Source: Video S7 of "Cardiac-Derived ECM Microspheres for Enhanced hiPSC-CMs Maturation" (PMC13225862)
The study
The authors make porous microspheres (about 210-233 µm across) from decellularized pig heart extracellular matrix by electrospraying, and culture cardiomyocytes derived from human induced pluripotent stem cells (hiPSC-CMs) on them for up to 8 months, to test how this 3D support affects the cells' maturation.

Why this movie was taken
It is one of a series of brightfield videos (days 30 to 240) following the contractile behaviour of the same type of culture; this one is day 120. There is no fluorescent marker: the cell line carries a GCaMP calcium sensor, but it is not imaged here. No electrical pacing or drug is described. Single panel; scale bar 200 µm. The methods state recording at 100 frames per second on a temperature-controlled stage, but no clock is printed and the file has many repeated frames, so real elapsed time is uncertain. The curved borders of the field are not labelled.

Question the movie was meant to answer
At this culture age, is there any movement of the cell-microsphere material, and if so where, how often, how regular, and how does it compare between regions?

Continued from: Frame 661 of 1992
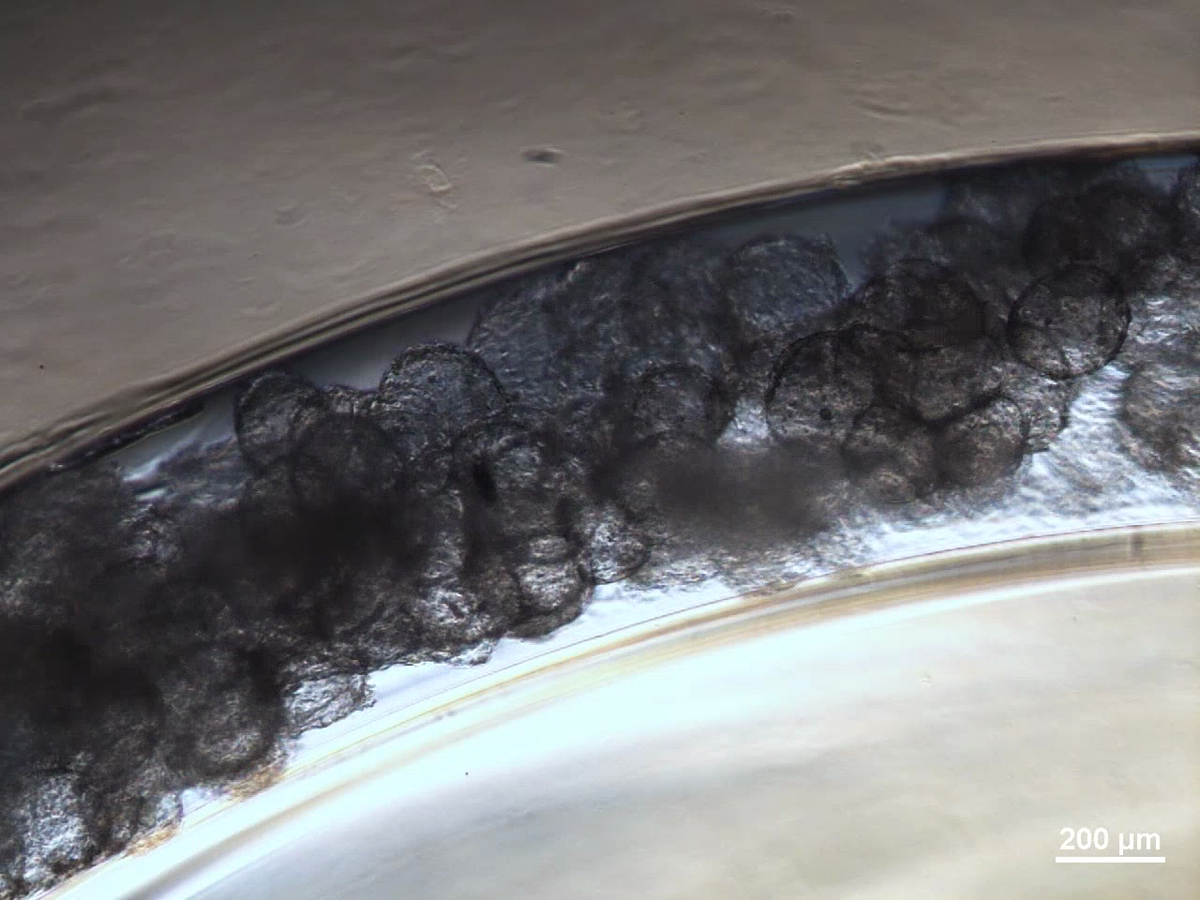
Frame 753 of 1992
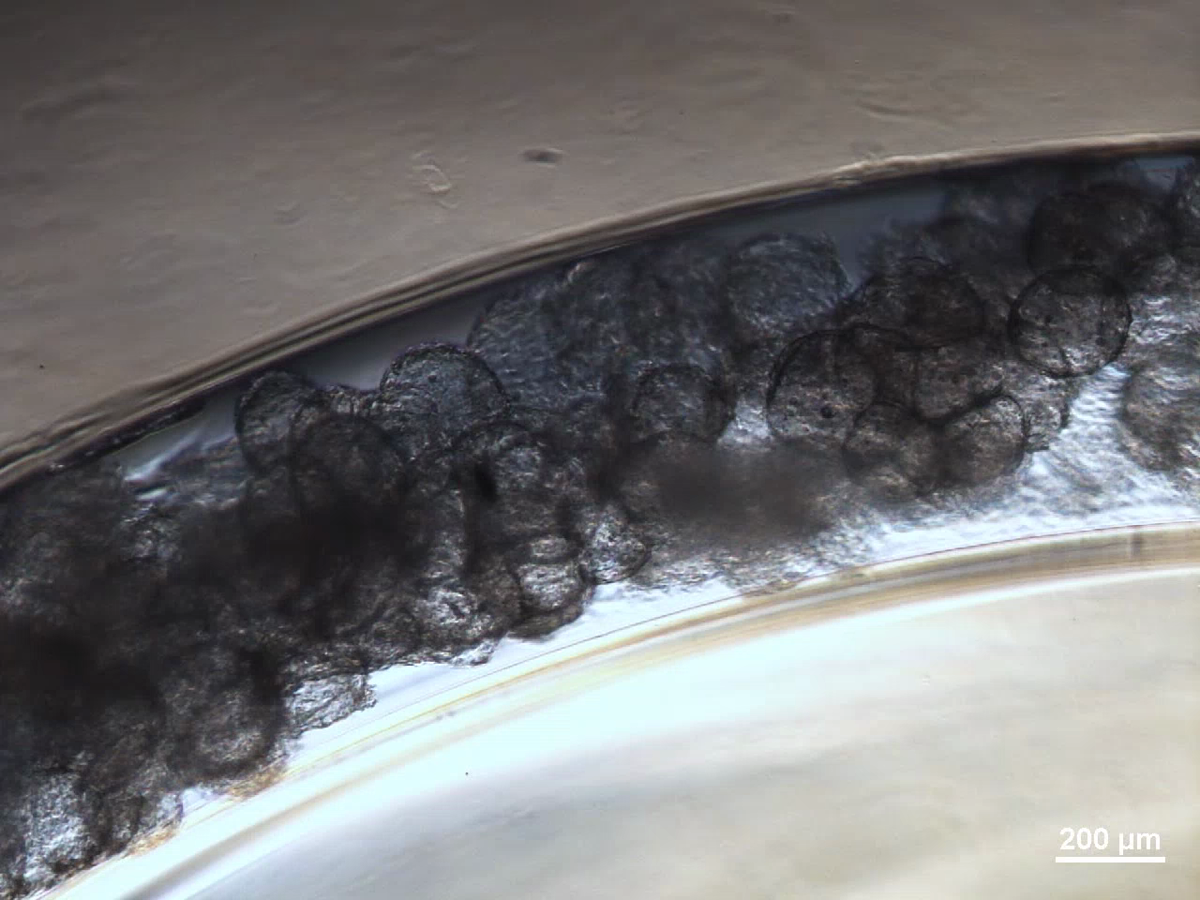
The cardiomyocytes stay in the resting phase at every moment of this interval. In the central cluster the bead nearest the outer border, the lobed inner beads and the ragged tissue edge lose their last micrometre of sideways offset and then hold their relaxed positions to frame 753. This fits the established spacing of about 150 frames, which puts the next beat after this interval.

The sharply rimmed group completes its slower return. Those beads start about 2 µm toward the inner border at frame 661, are within half a micrometre of rest by frame 685 and then stay still. Their change of position between the two ends of the interval is therefore the tail of the last shared beat, not a weak beat of their own. A fast return followed by a slow tail fits lingering tension as calcium falls, or viscoelastic recovery of cells and matrix. Brightfield cannot tell these apart.

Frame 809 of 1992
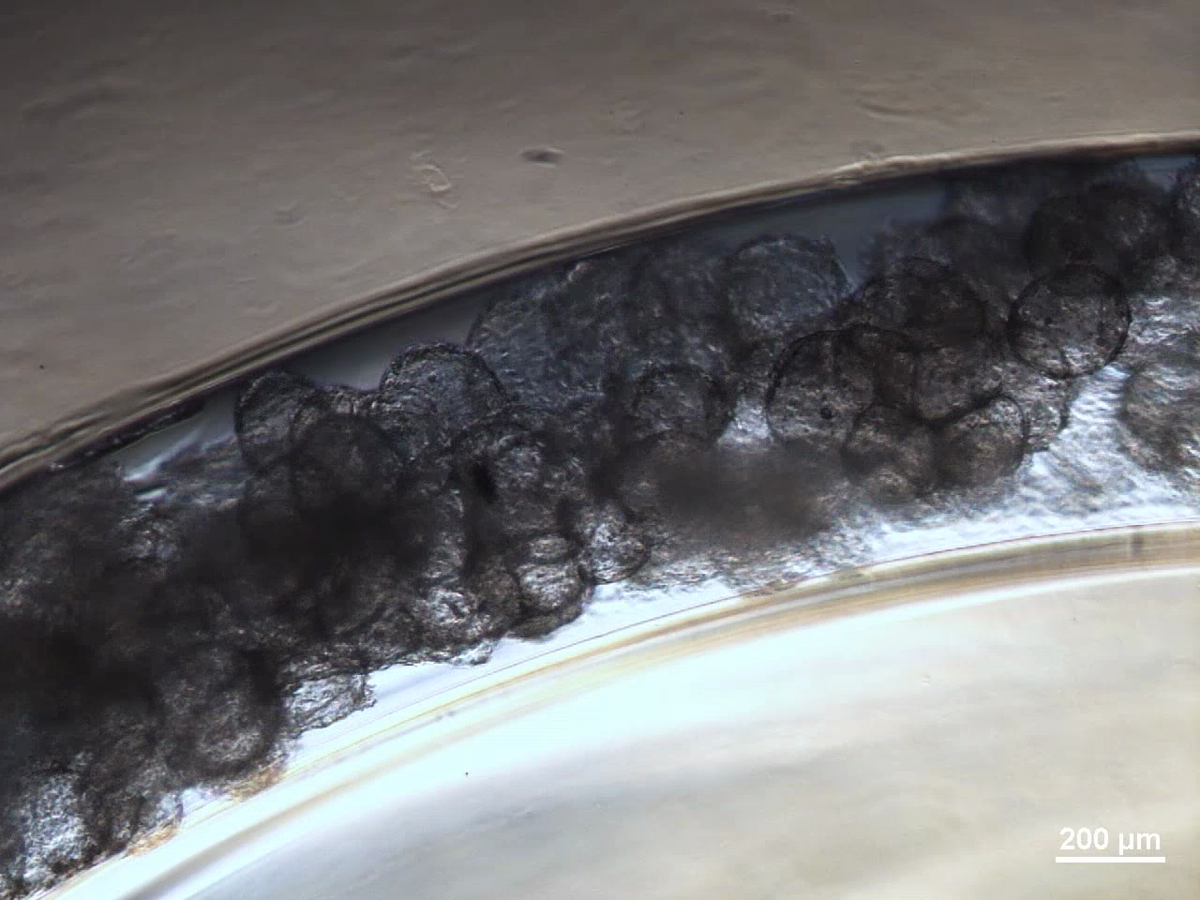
The cardiomyocytes beat once, late in this interval, just when the rhythm predicted. The pull begins at frame 773 and peaks around 785 to 793, when the bead nearest the outer border is drawn nearly 16 µm toward it, the lobed beads about 14 µm and the ragged tissue edge about 11 µm, the usual size. At frame 797 they are still 5 to 6 µm out, and by frame 809 they are within a micrometre of rest, while both borders stay fixed. The small offset at frame 809 is thus the tail of relaxation, not a weak contraction.

The timing supports regular firing from the culture's own pacemaking cells, with no late or skipped cycle. The sharply rimmed beads take part: they move about 4 µm along the band and then reach about 7 µm toward the inner border at frame 797, when the central beads are well into release, and keep about 1 µm of that offset at frame 809. They follow the same beat with a delay, which may be electrical or mechanical.

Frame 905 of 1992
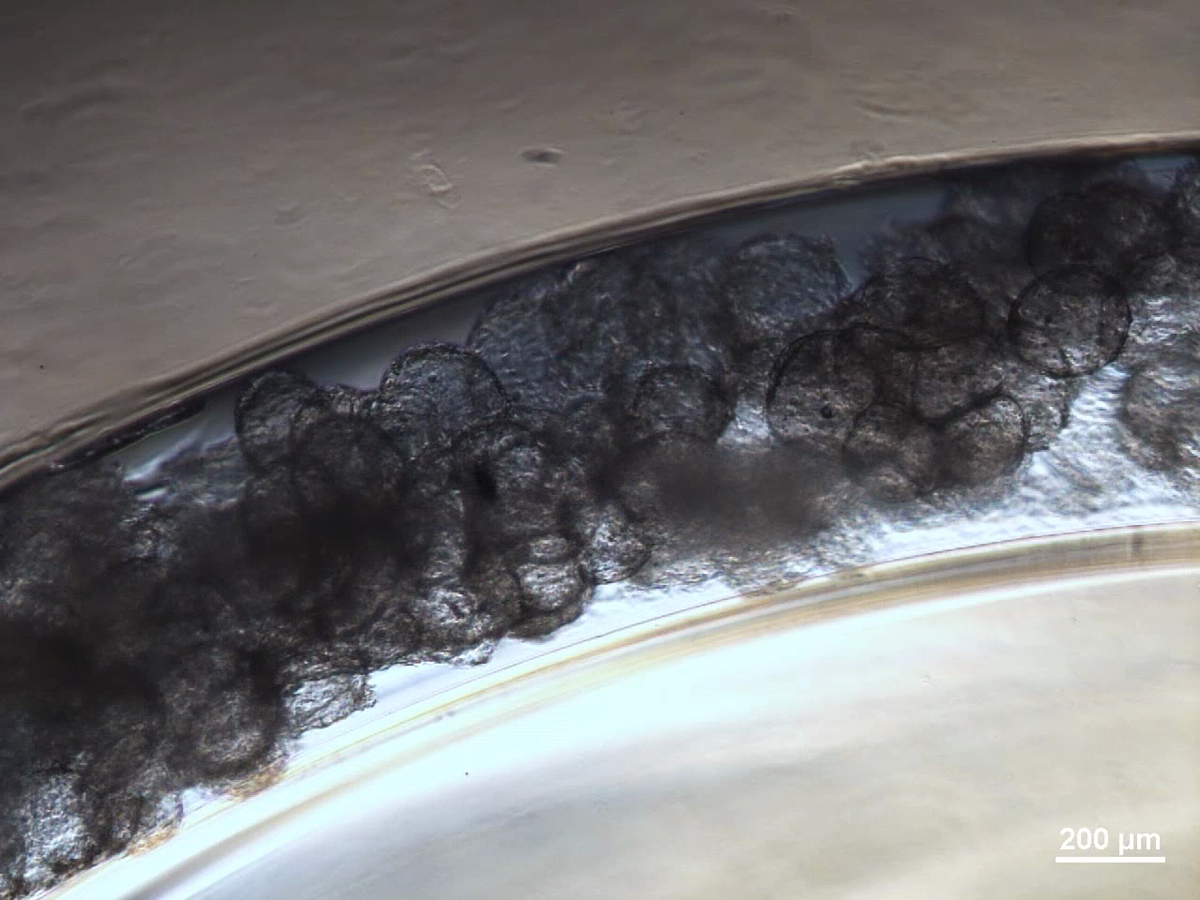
The cardiomyocytes stay mechanically quiet in both regions throughout this interval. The bead nearest the outer border, the lobed inner beads and the ragged tissue edge keep their resting outline after losing the last fraction of a micrometre left from the beat that ended near frame 809. No further pull is due before about frame 910 to 920 at the established spacing, so the silence is the normal pause between beats, not a missed cycle. The long quiet probably reflects low calcium in relaxed cells until the pacemaking cells reach threshold again.

The sharply rimmed beads settle over the first part of the interval from about 1 µm toward the inner border to rest, and then hold still. The bright gap between them and the small bead neither narrows nor widens. They show no beat of their own while the centre is quiet, which argues against an independent rhythm there.

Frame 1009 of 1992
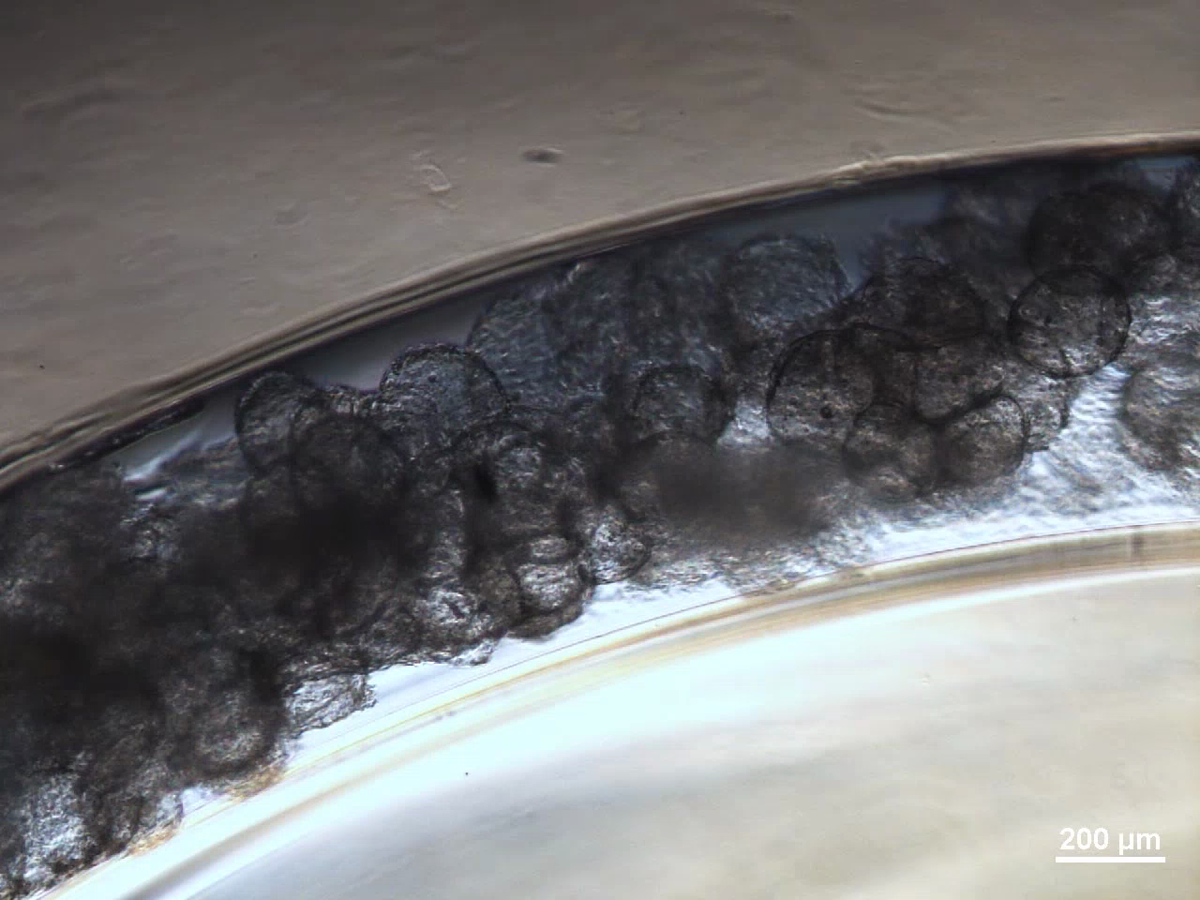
The cardiomyocytes beat once, early in this interval, then relax and stay quiet. The pull starts at frame 913 at the end of the band farthest from the sharply rimmed beads, which is about 4.5 µm toward the central cluster while the central beads are only about 3 µm out. By frames 925 to 933 the bead nearest the outer border is drawn about 15 µm toward it and the ragged tissue edge about 11.5 µm. At frame 940 the tissue is already partly released, still 8 to 11 µm out, and by frame 949 it is close to rest, while the borders hold still. This is a full-sized beat in which the outermost bead moves as much as the inner side.

Its onset comes about 140 frames after the previous one, so the rhythm stays regular. The sharply rimmed beads are drawn about 7 µm toward the inner border, hold there through frame 945 and still keep about 2 µm at frame 957. They join the beat but relax later than the centre, through either later excitation or slower mechanics.

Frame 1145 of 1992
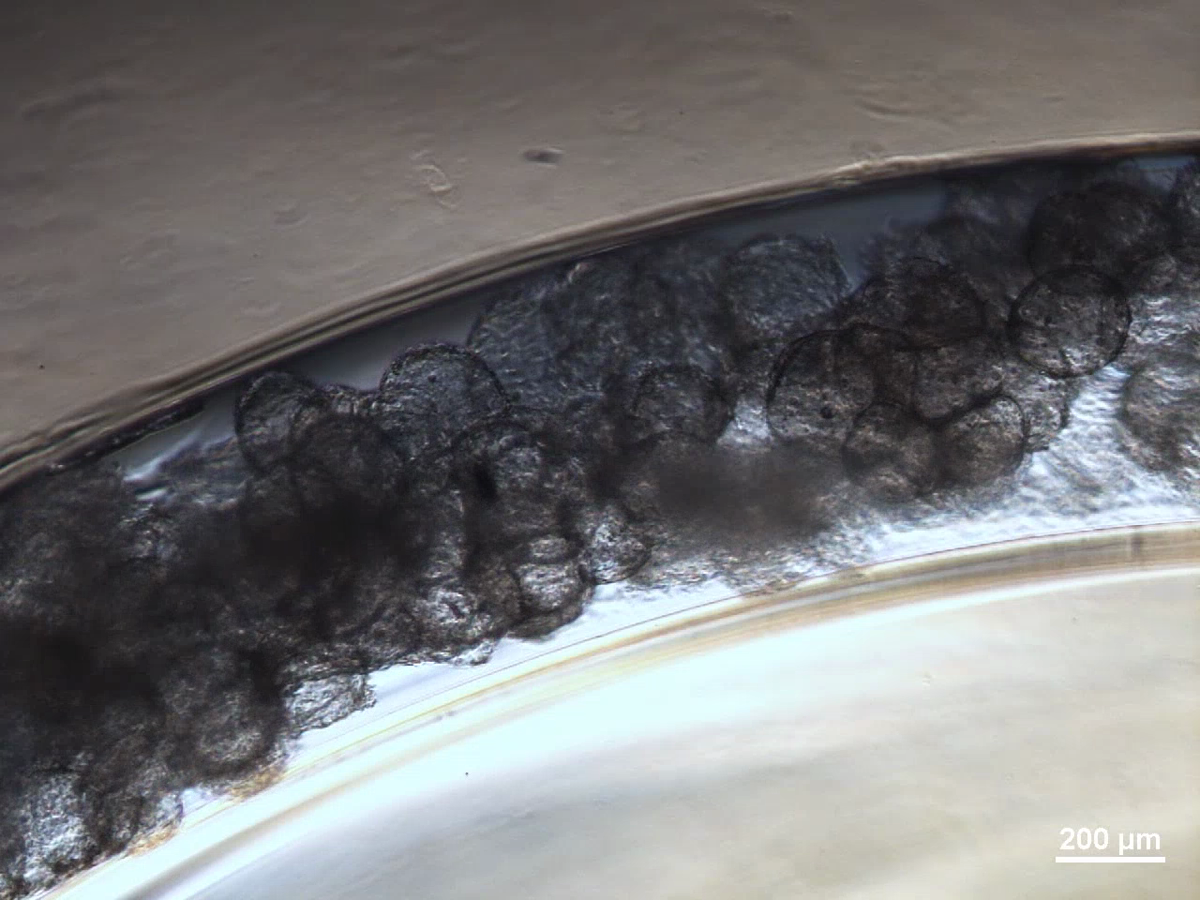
The cardiomyocytes beat once about midway through this interval, with rest on either side. At frame 1057 the end of the band farthest from the sharply rimmed beads has moved about 3 µm toward the central cluster, while the bead nearest the outer border and the sharply rimmed beads are still at rest. By frames 1069 to 1077 the outermost bead is drawn about 16 µm toward its border, the lobed beads about 14 µm and the ragged tissue edge about 11 µm. By frame 1097 they are back to within about a micrometre, while both borders hold still.

The onset follows the last by about 145 frames, so the spontaneous rhythm remains regular. The sharply rimmed beads are drawn about 7 µm toward the inner border, hold nearly all of that at frame 1085 when the centre is mostly released, and still keep about 2.5 µm at frame 1100. The order, far end first, centre next and sharply rimmed beads last, would fit excitation spreading along the band. Force transmitted through linked beads could produce some of the same delay.

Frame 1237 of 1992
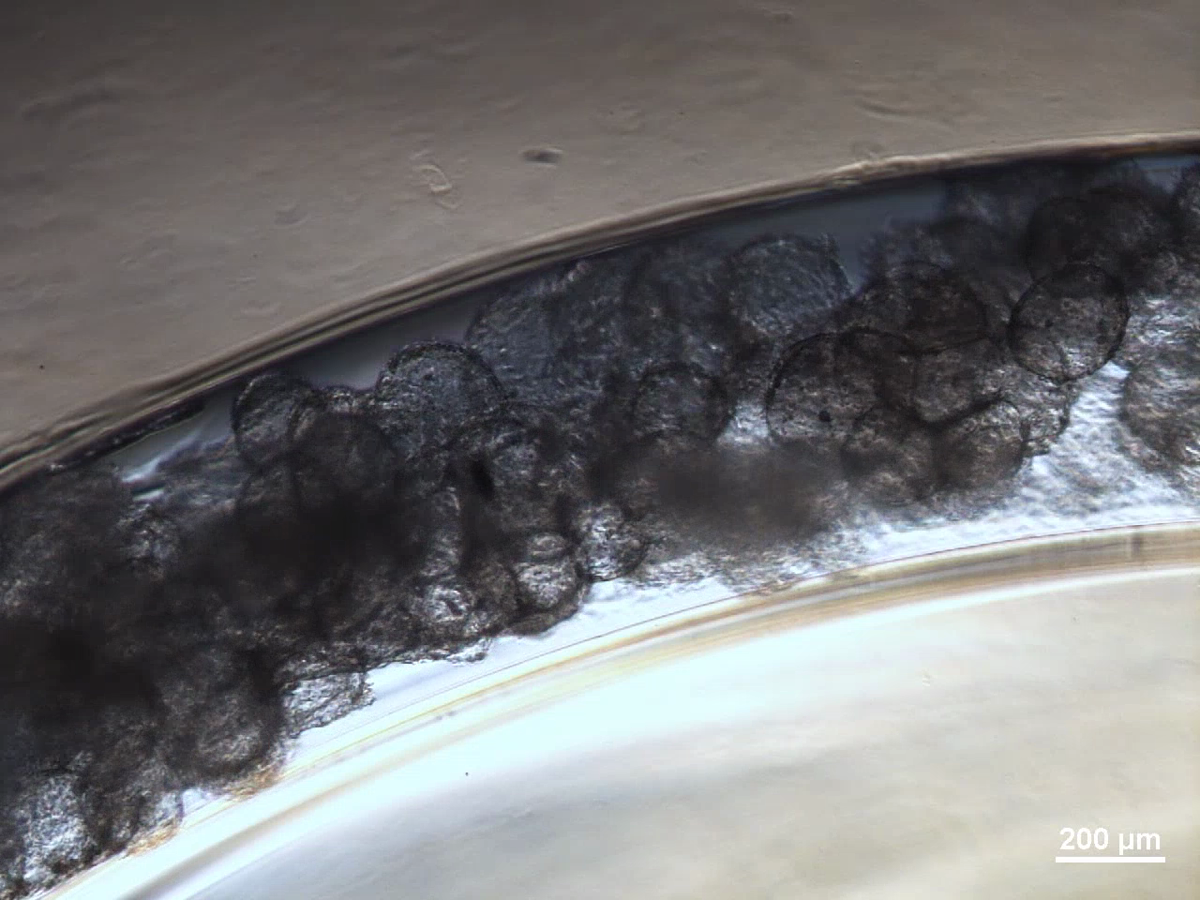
The cardiomyocytes rest until about frame 1201, then beat, and frame 1237 catches them during release. By frame 1205 the central beads are already 7 to 9 µm out. Around frames 1217 to 1225 the bead nearest the outer border is drawn about 15 µm toward it, the lobed beads about 14 µm and the ragged tissue edge about 11 µm. From frame 1229 to 1237 they are down to 4 to 6 µm, though a sideways pull of 5 to 6 µm along the band, away from the sharply rimmed group, remains. The end of the band on that side has already returned to rest. Both borders stay fixed. The picture is repeated here, so the apparent pause in release is not a real plateau.

The sharply rimmed beads are at their greatest displacement at this same moment, about 7 µm toward the inner border, including the bead with the dark spot. The three regions are thus in successive phases of one beat: the far end relaxed, the centre releasing and the sharply rimmed beads still pulled. Spreading excitation could produce this sequence, as could slower mechanics along the chain. The spacing is again about 150 frames.

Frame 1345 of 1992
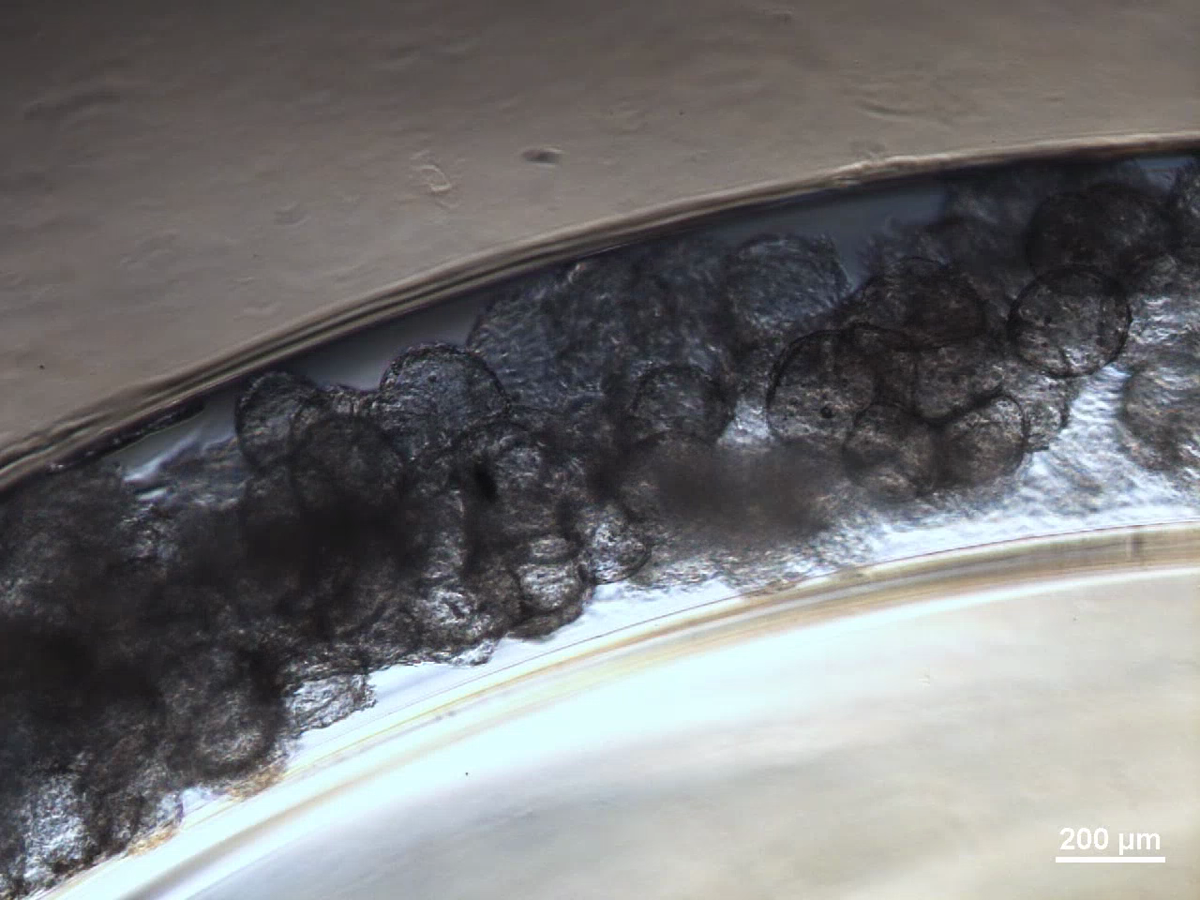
The cardiomyocytes finish the beat whose release was under way at frame 1237, then rest. By frame 1257 the bead nearest the outer border, the lobed inner beads and the ragged tissue edge have slid back about 6 µm along the band toward the sharply rimmed group and dropped their last 4 to 6 µm toward the inner border, while both borders stay fixed. They hold there through frame 1345. A release this brief, followed by a long hold, fits cells relaxing as calcium is cleared and linked matrix recoiling. The absence of another pull fits the established spacing, which puts the next beat near frames 1350 to 1375.

The sharply rimmed beads return too. They lose most of their 7 µm pull by frame 1257, keep about 1 µm and then settle to rest, moving toward the outer border while the central beads move away from it. The dark spot and nearby rims look different from frame 1237 because those beads have gone back to rest after the same beat. Opposite directions rule out the two groups sliding as one rigid block, but do not by themselves prove separate excitation.

